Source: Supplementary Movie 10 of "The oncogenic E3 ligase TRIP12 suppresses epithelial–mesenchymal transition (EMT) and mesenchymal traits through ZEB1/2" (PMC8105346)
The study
The authors stably deplete TRIP12 with shRNA in MCF10A cells, a human breast epithelial line, and examine cell adhesion genes, epithelial-mesenchymal transition (EMT) markers and cell movement. ZEB1 and ZEB2 are transcription factors known to drive EMT.

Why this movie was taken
It is the wound-healing (scratch) assay for MCF10A cells carrying shTRIP12-2 (6427-6447) and also treated with siRNAs against both ZEB1 and ZEB2 (siZEB1/2). A companion movie shows the same shTRIP12-2 cells with siControl. Cells were plated overnight in serum-free medium with additives, scratched from top to bottom with a 10 µl pipette tip and washed. Single panel, greyscale transmitted light, no fluorescent marker and no cell tracks drawn. The wound is the vertical gap between the two cell layers. 10X magnification; scale bar 100 µm. The methods give one image every 0.5 h until wound closure; no clock is printed.

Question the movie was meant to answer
How do TRIP12-depleted cells move into a scratch wound when ZEB1 and ZEB2 are also depleted, as a sheet or as separate cells, in what directions and how fast?

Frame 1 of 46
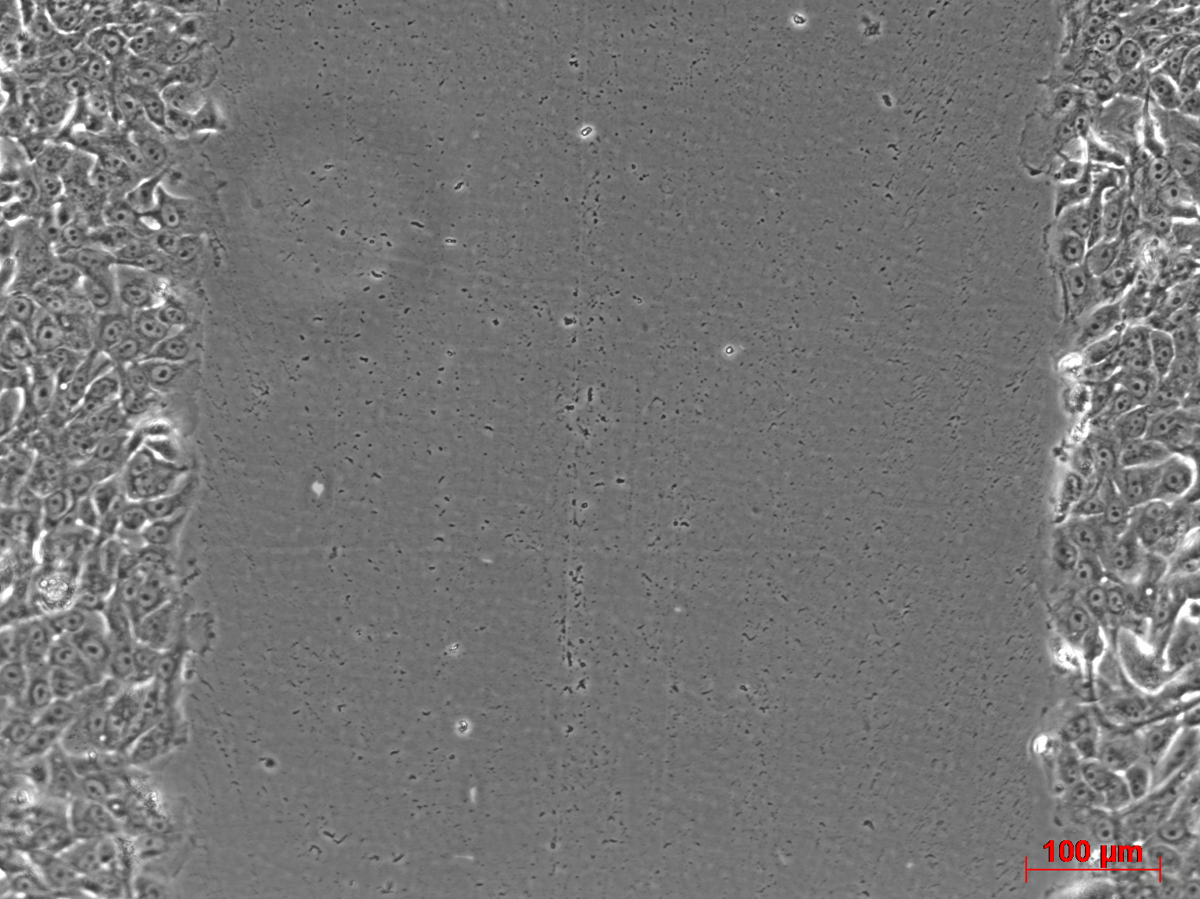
Two sheets of MCF10A breast epithelial cells face a wound about 630 µm wide, and the scratch has removed the neighbours that held their margins in place. In normal epithelia, E-cadherin junctions tied to actin let such a sheet advance together: freed edge cells push out Rac- and Arp2/3-driven lamellipodia, grip the substrate through integrins and pull on the cells behind. EMT loosens that coupling, and ZEB1 and ZEB2 promote it partly by repressing E-cadherin. These cells lack most of their TRIP12 and have also received siRNA against both ZEBs, so the test is whether they close the gap as a cohesive front or as separate cells; only the siControl companion can show what the ZEBs contribute.

The system is at the start of its response. Both margins are still fairly straight and no spread cell has entered the gap. Behind them the cells are crowded and mostly polygonal, with clear nuclei and nucleoli. A few broad slits in one sheet suggest that contact there is not uniformly tight; the bright borders elsewhere say less, because this frame is slightly out of focus. Thin, ruffled lamellae already fringe parts of both edges, so some border cells have probably begun to polarise toward the free space. Bright, rounded cells along one margin were probably damaged or loosened by the tip.

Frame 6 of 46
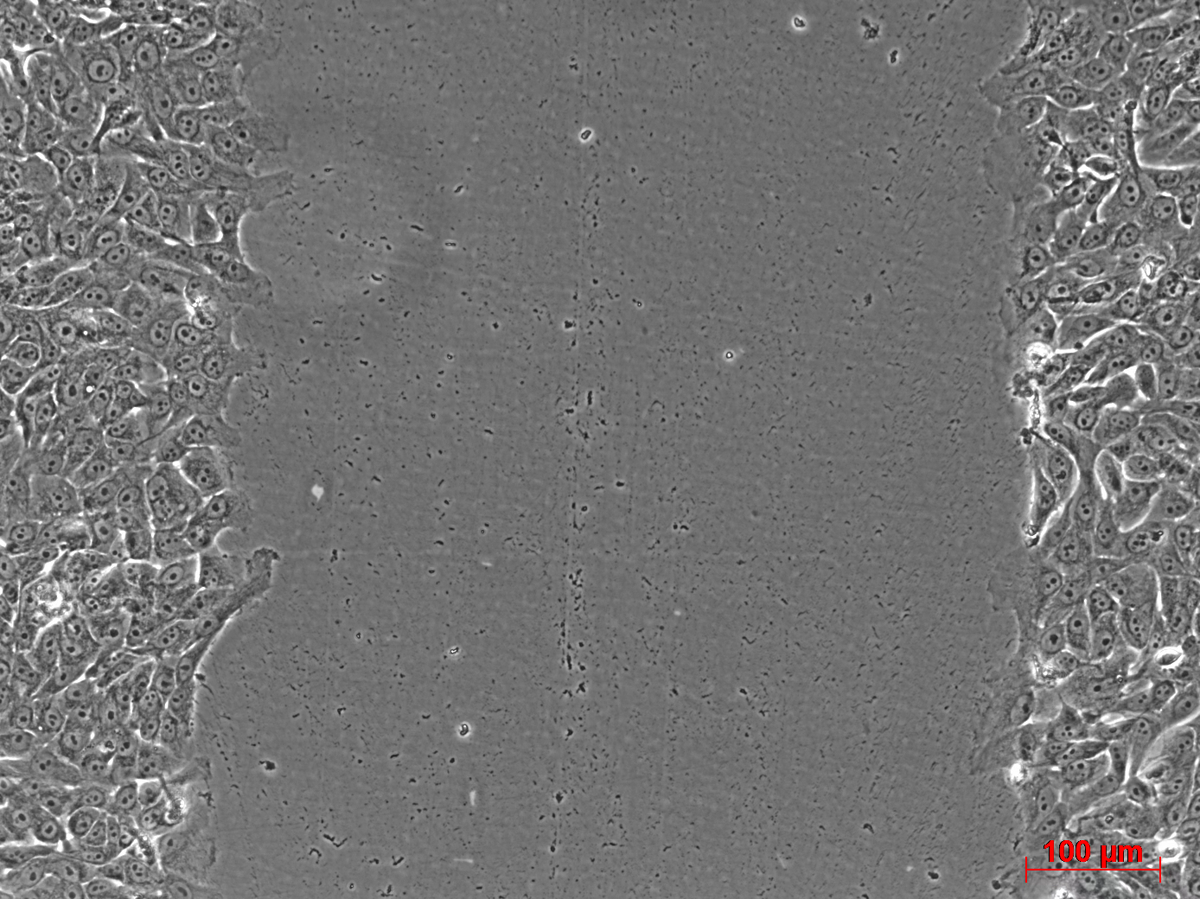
Both sheets are now advancing while staying joined. In 2.5 h each margin has moved roughly 25-50 µm in most places, about 10-20 µm/h, and no cell has separated into the gap. Border cells spread broad, thin lamellae, probably Rac- and Arp2/3-driven, while nuclei in the rows behind move the same way, so this is more than edge spreading.

The front is uneven. On one sheet, a border cell that was already ruffling at the start has become an elongated leader, heading obliquely along the margin as well as outward. The smooth concave edge trailing from it suggests contractile tension, perhaps from an actomyosin cable, which phase contrast cannot show. Opposite, the damaged cells seem to hold back a short stretch.

Several slits in that opposite sheet have closed as its cells flattened and regained contact. One cell there rounded up, and small paired cells replaced it within half an hour, probably a division.

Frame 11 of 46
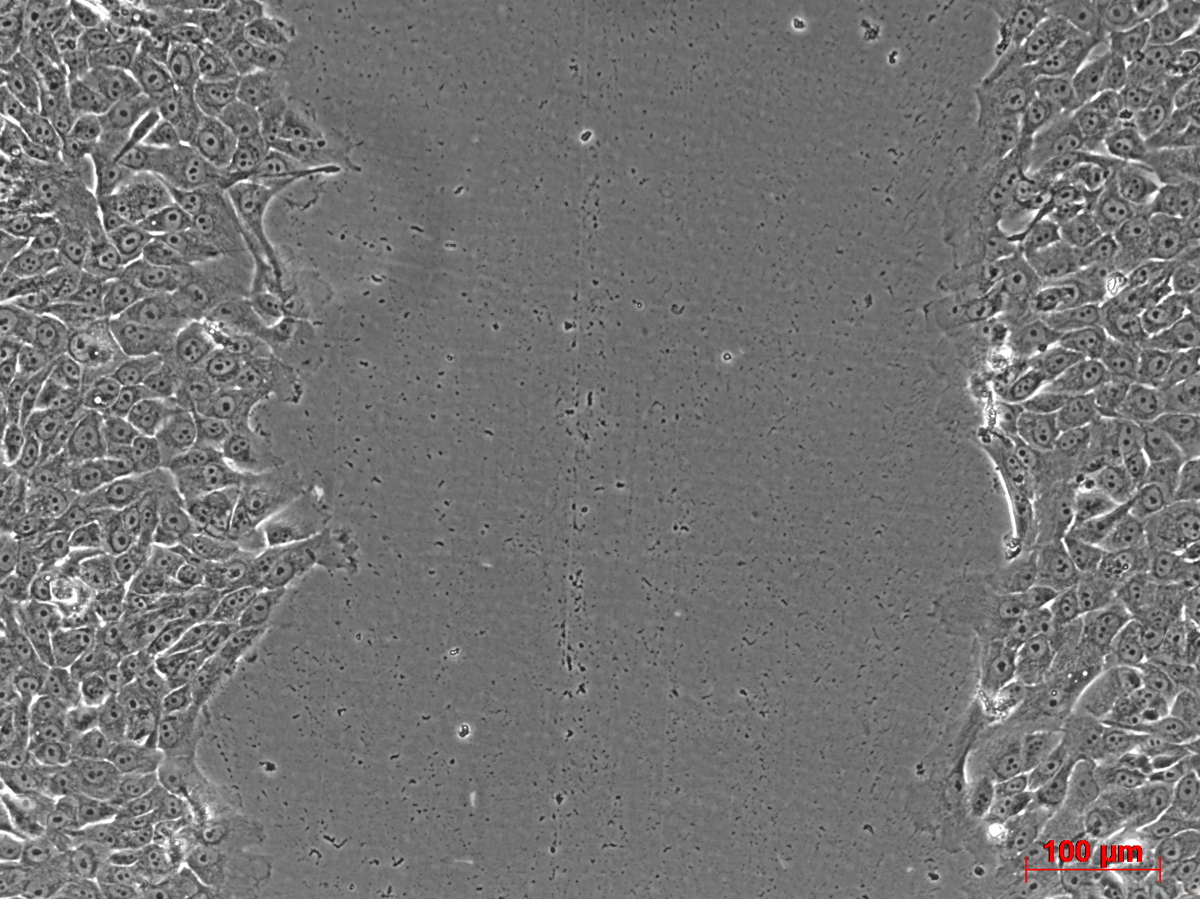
The sheets keep advancing as joined layers, but each front now moves at very different rates along its length. The first leader and the rows behind it have gained about 60 µm in 2.5 h (roughly 24 µm/h), and some of the opposite margin has gone as far. The concave edge beside the leader has barely moved at its deepest point, so the finger is steepening. A second strained site has appeared further along that sheet: a border cell has been drawn into thin arms spanning two protruding points, with a smooth arc between them. Such arcs usually reflect contractile actomyosin pulling between adhesions, probably also here.

The opposite sheet looks better knit, since most of its slits have closed. Its damaged cells have been carried forward about 30 µm, so they slow that stretch rather than anchor it, and the neighbouring border cell has only a taut, lamella-free edge. Junctions are probably transmitting force, although nothing here reports tension directly, and an elongated border cell further along that margin has partly parted from its followers. No cell has migrated free.

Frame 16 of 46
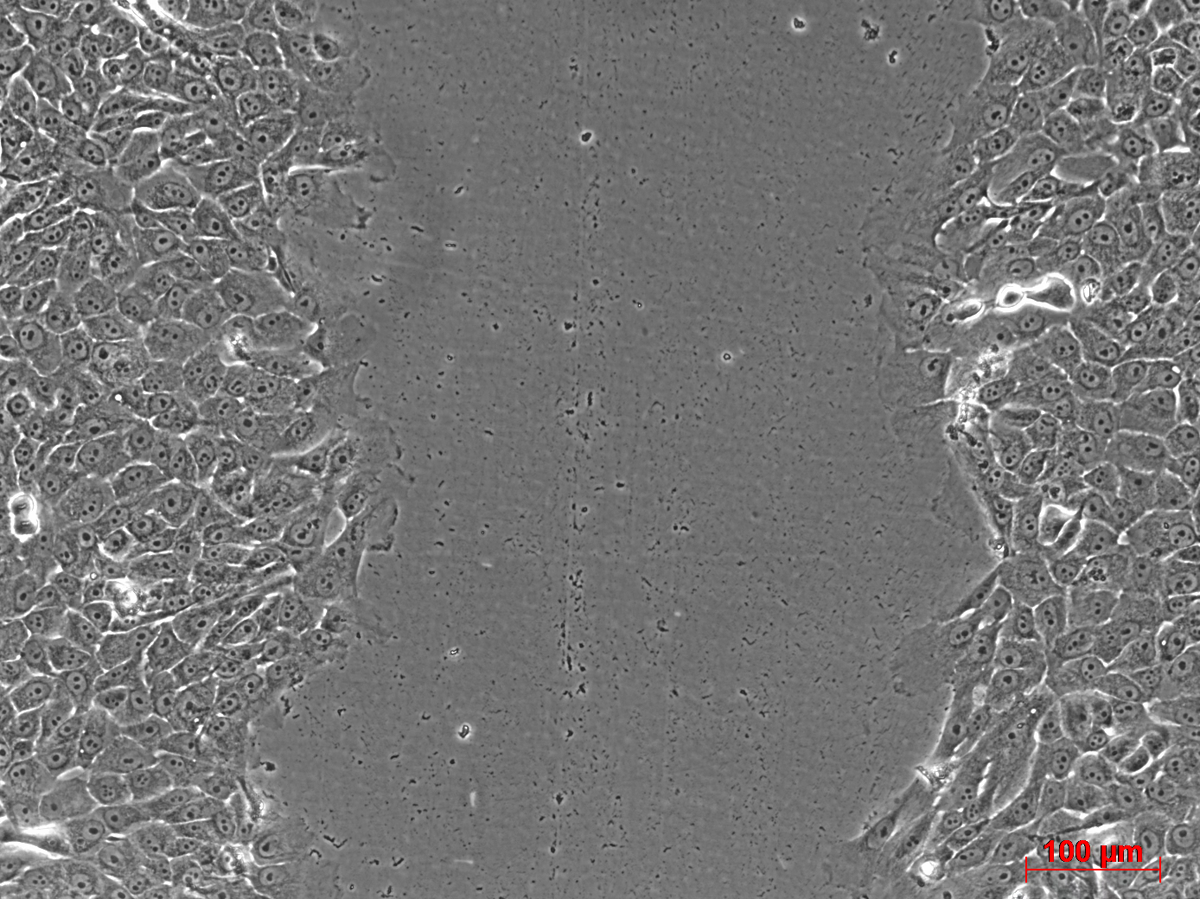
The lagging stretches are now catching up, so both sheets remain joined and one front has straightened. The concave edge beside the first leader has filled in, gaining about 45 µm at its deepest point and up to 90 µm along its flank (roughly 18-36 µm/h), while the leader gained only about 30 µm. Its narrow tip briefly drew back, then broad lamellae spread from several border cells, so leadership is now shared. The second arc has likewise been replaced by lamellae. Any contractile cables there were therefore temporary, probably giving way to Rac-driven protrusion.

Opposite, the taut border cell has extended a lamella, and lamellae now project ahead of the damaged cells. Further along, elongated cells lean obliquely into the wound and are only loosely packed, but none has separated.

Several cells behind the margins rounded up or formed bright pairs, one apparently in cytokinesis. Proliferation thus continues, but migration must account for most of this rapid closure. The gap is now about 400-460 µm.

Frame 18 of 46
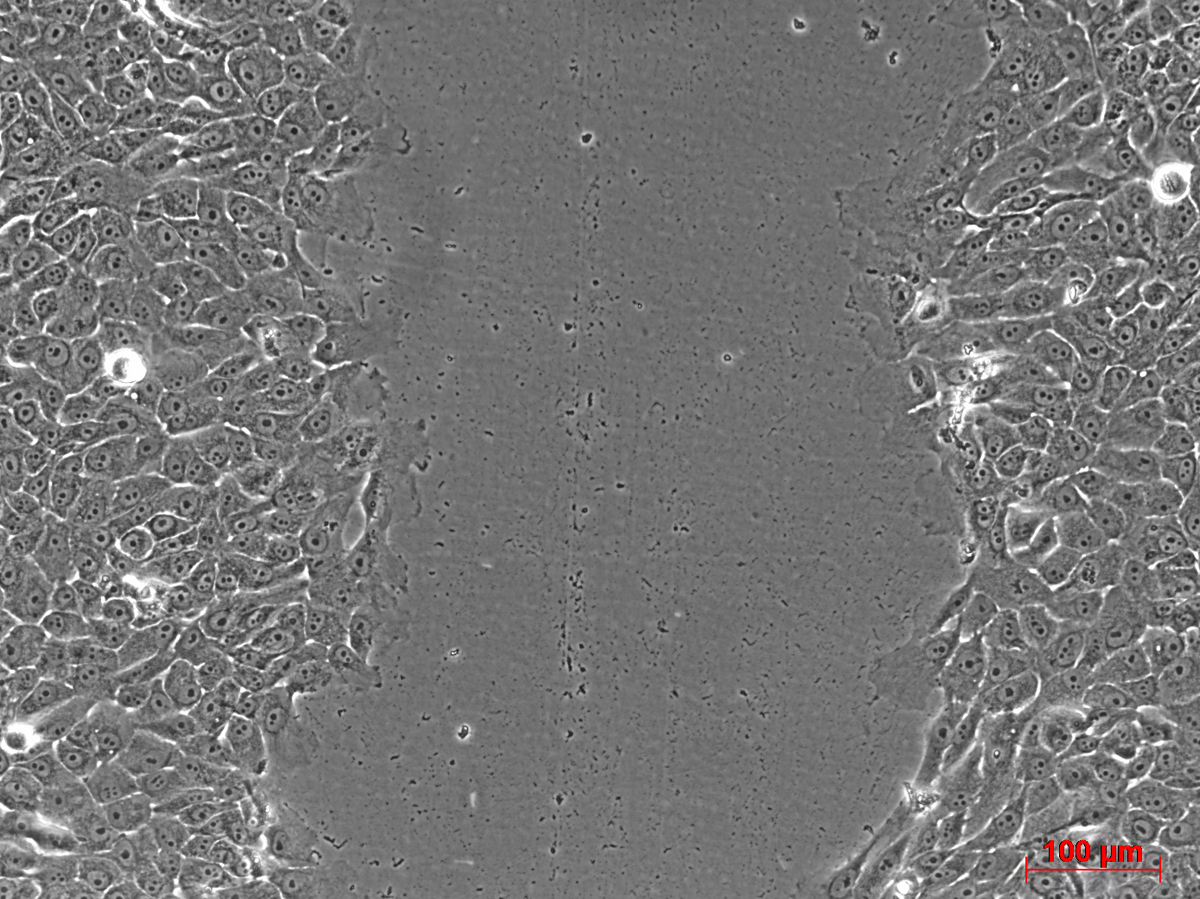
Both sheets keep closing the wound as connected fronts, with rows behind the border moving too. That fits cells pulling on one another through junctions, but followers can also crawl on their own by cryptic lamellipodia hidden under their neighbours (PMC8265563), which phase contrast cannot show. In 1 h many border stretches gained about 15-25 µm, leaving a gap of roughly 350-450 µm. On the straightened front, several border cells share a lamellar fringe, and one that trailed lower down advanced nearly 30 µm with its nucleus.

Cohesion has local flaws. A slit just behind that front has lengthened while moving forward with its neighbours: the border cell bordering it has partly parted from its followers but stays attached on either side, so it has not escaped. Opposite, the formerly taut border cell has moved forward behind a broad lamella, while the one ahead of the damaged cells has drawn in part of its own. The elongated cells still advance obliquely together.

The pair in cytokinesis has flattened back into the layer, and other cells have rounded up, probably for mitosis.

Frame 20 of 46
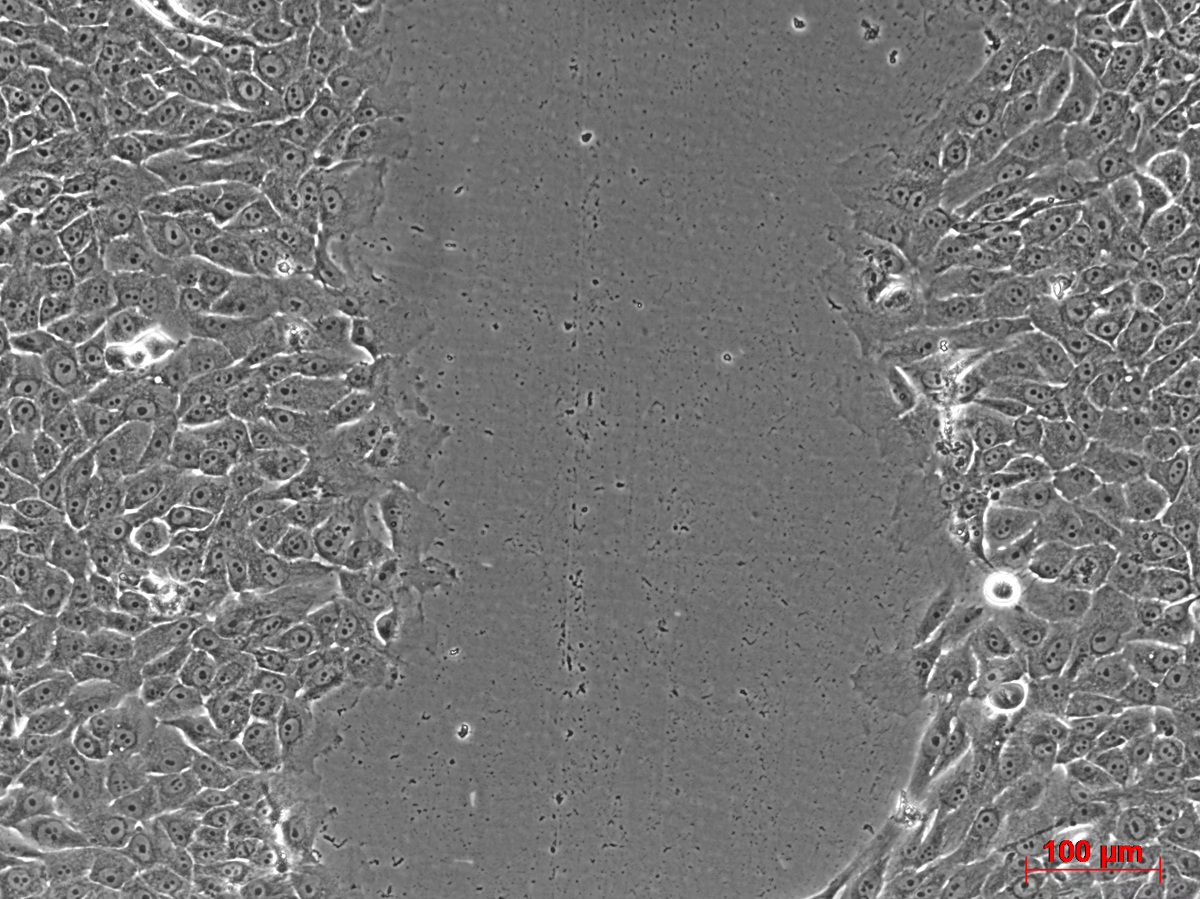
The two sheets keep closing as connected fronts, and cells are dividing within them without breaking the advance. In 1 h, many border stretches gained about 10-25 µm while others barely moved, leaving a gap of roughly 320-440 µm. The formerly taut border cell carried its nucleus about 14 µm behind its lamella, and a cell behind it is stretched toward the wound, consistent with forward pulling on followers. On the other front, the partly detached border cell also moved forward with its neighbours, so it still has not escaped.

Two rounded cells, one in each sheet, each split within half an hour and their daughters are spreading back into the layer. Near the obliquely moving cells, a broadly spread cell rounded up abruptly in the last half hour. The dark mass in its nucleus had been visible for hours, so it may have been large nucleoli as much as condensing chromatin. This cell moved about 13 µm toward the gap in 1 h, but it was drifting that way just as fast while still flat, so rounding did not visibly change its pace and the movie does not show whether its neighbours carry it. The elongated group still advances obliquely beside a smooth, probably tense edge.

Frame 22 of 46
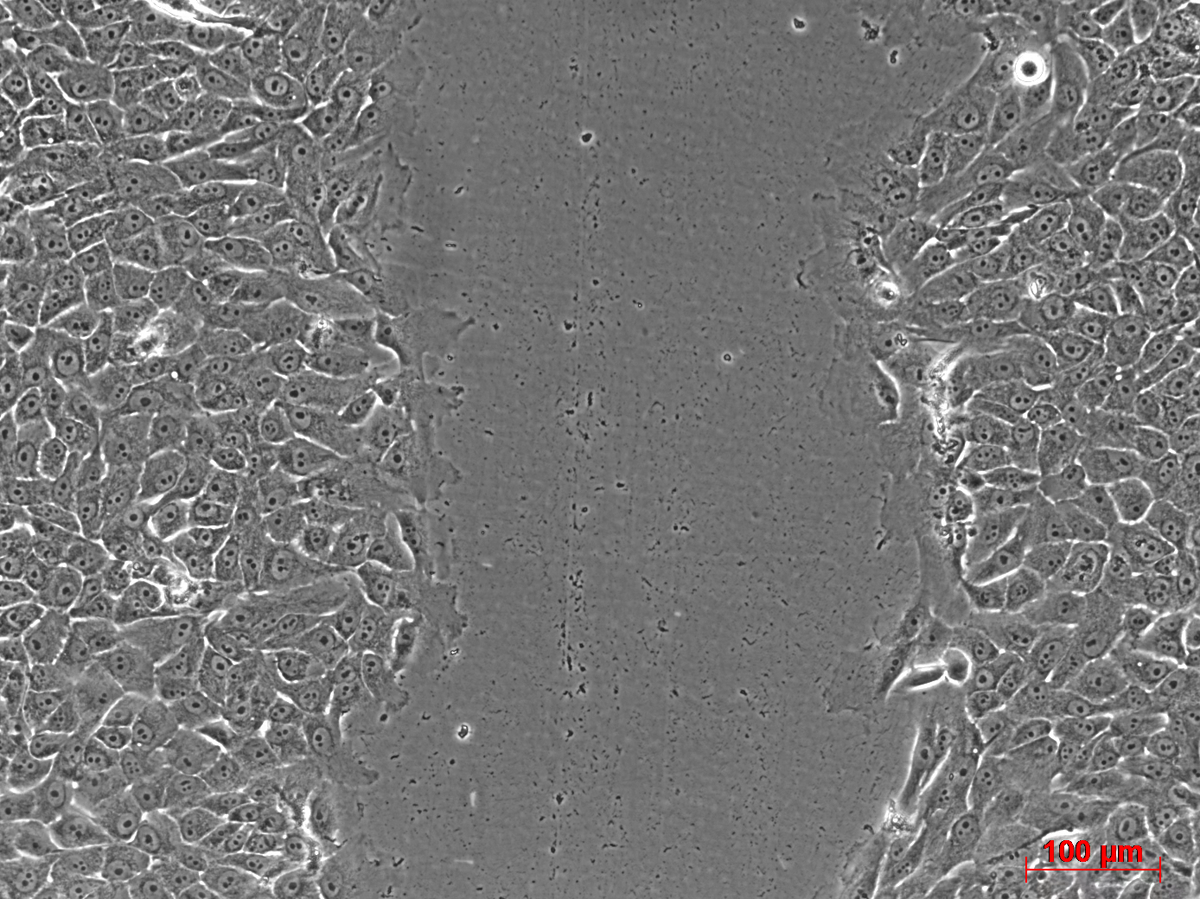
The sheets keep closing the wound while staying joined, and three cells have divided in or just behind one front without leaving it. The cell that had rounded near the oblique group split within half an hour, confirming mitosis, and its daughters flattened back among their neighbours half an hour later. A second mitotic cell nearby also became a pair. Beside the obliquely moving group, a third cell rounded and split; one daughter is already elongated toward the gap. All three pairs lie roughly across the margin. In other epithelia, stretch and cell shape orient spindles, so traction may do so here, but three divisions are too few to tell.

Lamellae gained about 10-25 µm in many places and roughly 40 µm at most, leaving a gap of about 270-400 µm. The smooth edge beside the oblique group has lost its taut outline: its far end drew back while the concavity filled, probably as tension released. The partly parted border cells on both fronts remain attached.

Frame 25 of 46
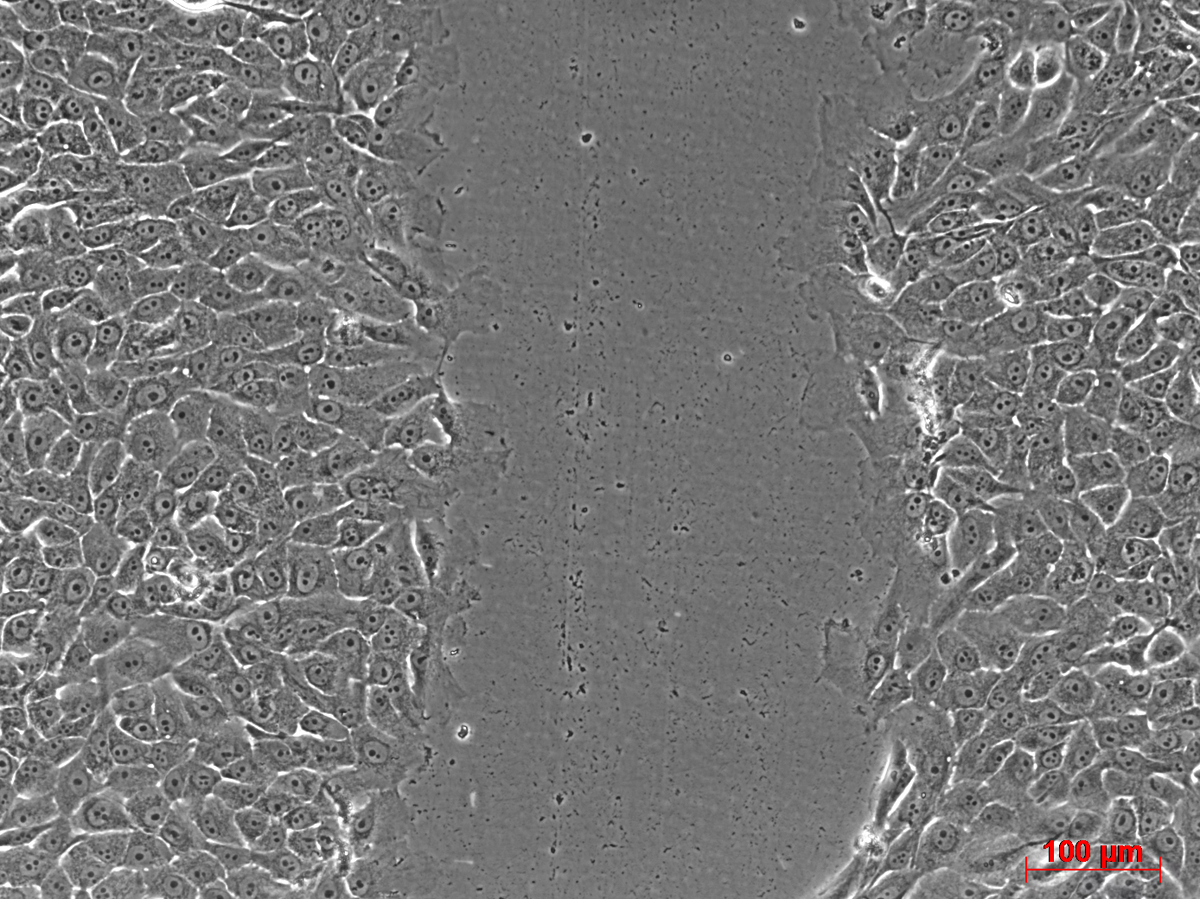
Both sheets keep closing the wound as joined layers, and the first rows behind keep pace with the border. In 1.5 h many stretches gained about 15-40 µm, leaving a gap of roughly 225-350 µm. Bright bodies lodged several rows back were carried about 20 µm forward in both sheets, so the layers themselves are moving, not just their lamellae. Motion falls off further in: a body nearly 200 µm behind one front moved only about 7 µm, so that sheet is stretching as it advances.

The largest gain, about 60-70 µm, came where broad lamellae filled a concave stretch near a mitotic cell. That cell stayed round for at least half an hour, then split, and its daughters are flattening among their neighbours.

The leader of the oblique group now protrudes and translocates out of step: its lamella stalled or drew back slightly while its nucleus advanced about 14 µm. A follower behind it has become narrow and stretched toward it, consistent with junctional pulling. The daughters beside it have respread, and the concavity next to them has partly filled. Border cells beside slits remain attached; none has escaped.

